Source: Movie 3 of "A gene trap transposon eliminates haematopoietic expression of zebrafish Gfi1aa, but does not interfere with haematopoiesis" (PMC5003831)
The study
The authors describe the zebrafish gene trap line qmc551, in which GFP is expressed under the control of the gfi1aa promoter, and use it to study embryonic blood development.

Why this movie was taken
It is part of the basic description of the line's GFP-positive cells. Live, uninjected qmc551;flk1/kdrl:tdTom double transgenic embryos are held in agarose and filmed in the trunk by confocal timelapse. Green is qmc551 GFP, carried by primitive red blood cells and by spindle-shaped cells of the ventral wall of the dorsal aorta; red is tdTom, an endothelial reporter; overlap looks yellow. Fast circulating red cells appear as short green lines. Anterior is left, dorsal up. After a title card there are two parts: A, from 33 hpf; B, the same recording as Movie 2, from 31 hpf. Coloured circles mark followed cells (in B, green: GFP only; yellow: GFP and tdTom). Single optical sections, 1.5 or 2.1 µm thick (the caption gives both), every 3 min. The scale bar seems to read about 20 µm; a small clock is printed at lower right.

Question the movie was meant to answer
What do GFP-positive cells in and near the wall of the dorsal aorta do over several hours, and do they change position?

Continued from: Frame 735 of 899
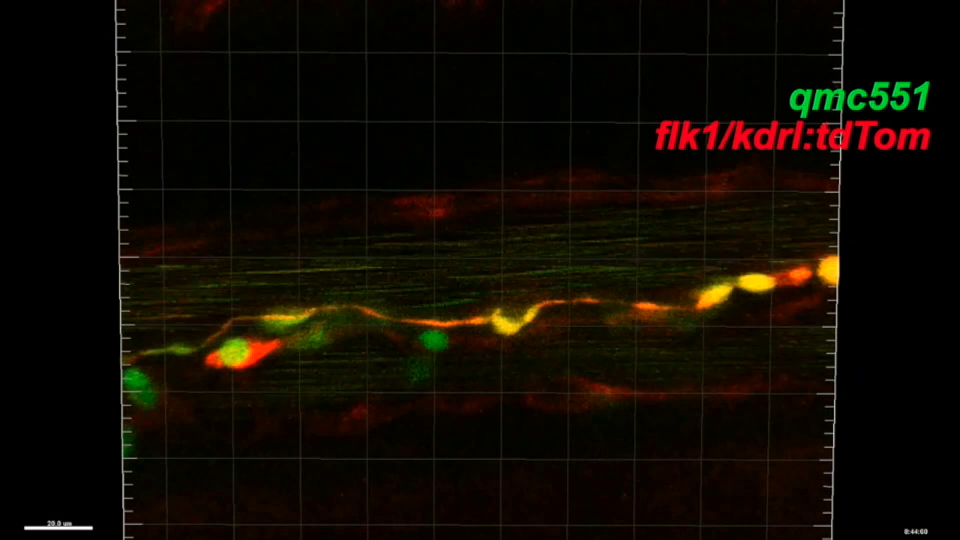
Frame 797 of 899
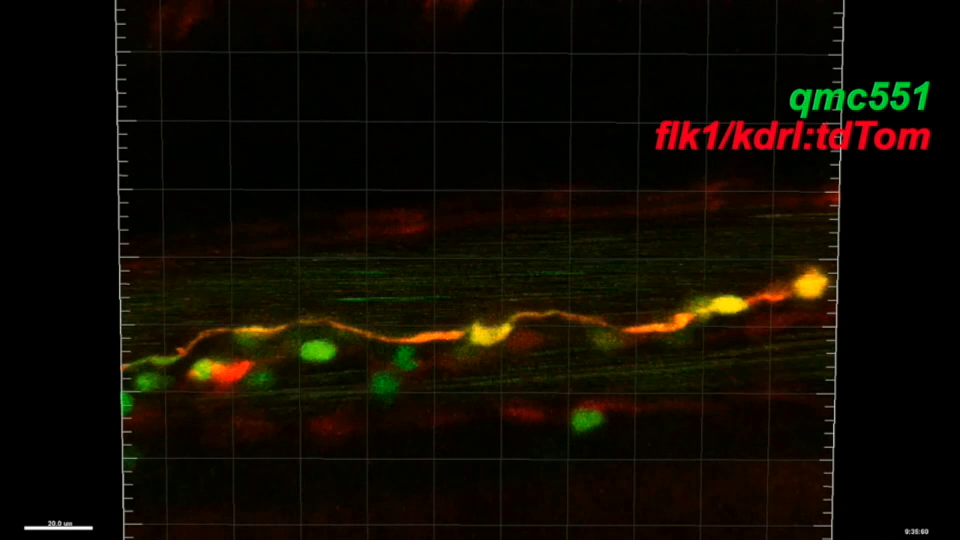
The aortic floor still holds its cup-shaped double-positive cell, which contracts into a compact body over about 51 minutes. Its lumen-facing hollow fills in, yet wall still joins both ends, so the cup has not led to exit here.

Farther tailward, the headward of the two plump double-positive cells thins into a tdTomato-rich strip. GFP is too stable to vanish this quickly, so that cell has probably slipped out of the section, leaving a neighbour's wall in view.

Beneath the floor, GFP-only cells keep rearranging. Dim profiles under the arch give way to one bright oval clear of the wall, and the lower cell of a nearby pair brightens as the upper shrinks; crawling or passage through the plane fits both. The GFP ball now sits at the headward end of the tdTomato-rich body, favouring two touching cells over one double-positive cell.

A GFP-only cell also appears just ventral to the vein wall and stays there, probably adherent outside the bloodstream.

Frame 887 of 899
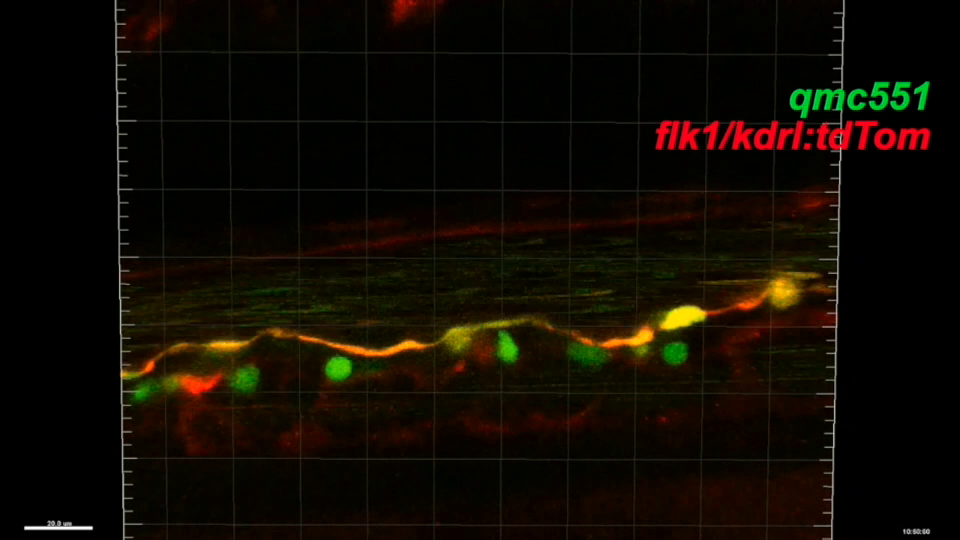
The GFP-only cells beneath the aortic floor are migrating actively, in different directions, while the double-positive wall cells mostly hold their places. The clearest case is the cell at the ventral vein wall that I called adherent. It extends a process dorsally, crosses the vein wall, elongates and climbs about 20 µm over roughly half an hour, ending pressed under the aortic floor. It stays in the section at every 3 min sample, so it is very probably one cell, and movement is not only aorta-to-vein.

Under the arch, two GFP-only cells come to lie side by side, then move apart headward and tailward from about 10 to nearly 30 µm in half an hour. Tissue drift cannot pull neighbours apart, so they probably crawl through the gap between artery and vein, although the tailward cell almost fades midway and could have been replaced. The second cell more likely arrived than formed by division.

The compact former cup cell dims beneath continuous thin wall. The study's Movie 2, from the same recording, marks this cell as part of its case for basal exit; here exit is likely but incomplete, and the aortic roof also looks different, so the plane probably shifted. The tdTomato-rich body loses its GFP overlap, supporting two touching cells. Tailward, a GFP-only cell appears beneath a persistent plump double-positive cell, with no exit seen.

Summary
The dorsal aorta of the zebrafish trunk carries blood while endothelial cells in its floor run a blood programme, reported by qmc551 GFP alongside inherited or ongoing kdrl:tdTomato. From other work, such cells bend ventrally and leave as blood precursors. In part A, nearly seven hours from 33 hpf by counting 3 min time points, the arrowed double-positive cell rounded (frame 215), gave off a luminal body that vanished (251–295), became angular (405), then flattened back into the wall (473). A tailward double-positive cell dropped below the floor around frame 251, a probable exit, and a GFP-rich floor cell left ventrally and sank to vein level (433–473).

Part B shows about five hours; the clock runs from 5:47 at frame 519 to 10:50 at 887. If it counts from the start at 31 hpf, these are roughly 37–42 hpf. Double-positive cells mostly reshaped in place, one bending into a cup and then dimming under closed wall (735–887). GFP-only cells beneath the floor appeared, disappeared and rearranged. In the last 75 minutes one climbed from the ventral vein wall to the aortic floor and two others parted by nearly 30 µm. Primitive red cells streaked past throughout.

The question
The movie answers this in large part: GFP-positive cells do change position. The best-supported case is the GFP-only cell that moves from the ventral vein wall to the aortic floor (797–887), in the section at every sample. Two neighbours also part in opposite directions, which tissue drift cannot explain. In part A, a GFP-rich cell descends from the floor, another GFP-rich profile shifts roughly 9 µm along the wall (451–473), and GFP-positive cells move in the tissue ventral to the vein (215–243, 409–439). Most double-positive wall cells stay and reshape, as the arrowed cell of part A does (215–473). Probable ventral exit of a double-positive cell appears around frame 251, and less directly near 405, 631 and 887. The luminal body of part A may have entered the aorta; no cell is clearly seen joining the circulation through the vein. The thin section often makes movement, replacement and loss from the plane indistinguishable, so many individual fates remain uncertain.

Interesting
First, bulging looks reversible. The arrowed cell in part A rounds, protrudes ventrally and returns to a spindle (215–473). In other work on older embryos, contraction during exit pulses and pauses, and reaching the cup stage takes 6.5 hours on average (PMC6105311), so a pause or return is plausible. Confidence is moderate, because the plane could have shifted; full-depth imaging with membrane and junction markers would test it.

Second, the same cell formed a luminal body, roughly 8 µm across, that stayed close for about a quarter of an hour and then vanished within one sampled step (243–257). It could be a daughter cell released into flow, or a shed fragment; the study's Movie 5 follows another haemogenic cell leaving toward the lumen. Confidence is high that a body separated in this plane, low about its nature; a histone reporter and faster volumetric imaging would show whether it had a nucleus.

Third, GFP-only cells move in several directions between and around the vessels (433–473, 797–887). They may be primitive blood cells patrolling or trapped there, rather than cells from the aortic wall. Confidence is high for migration, low for identity. Photoconverting floor cells and crossing in erythroid and myeloid reporters would test their origin; runx1 loss should spare them if they are primitive.

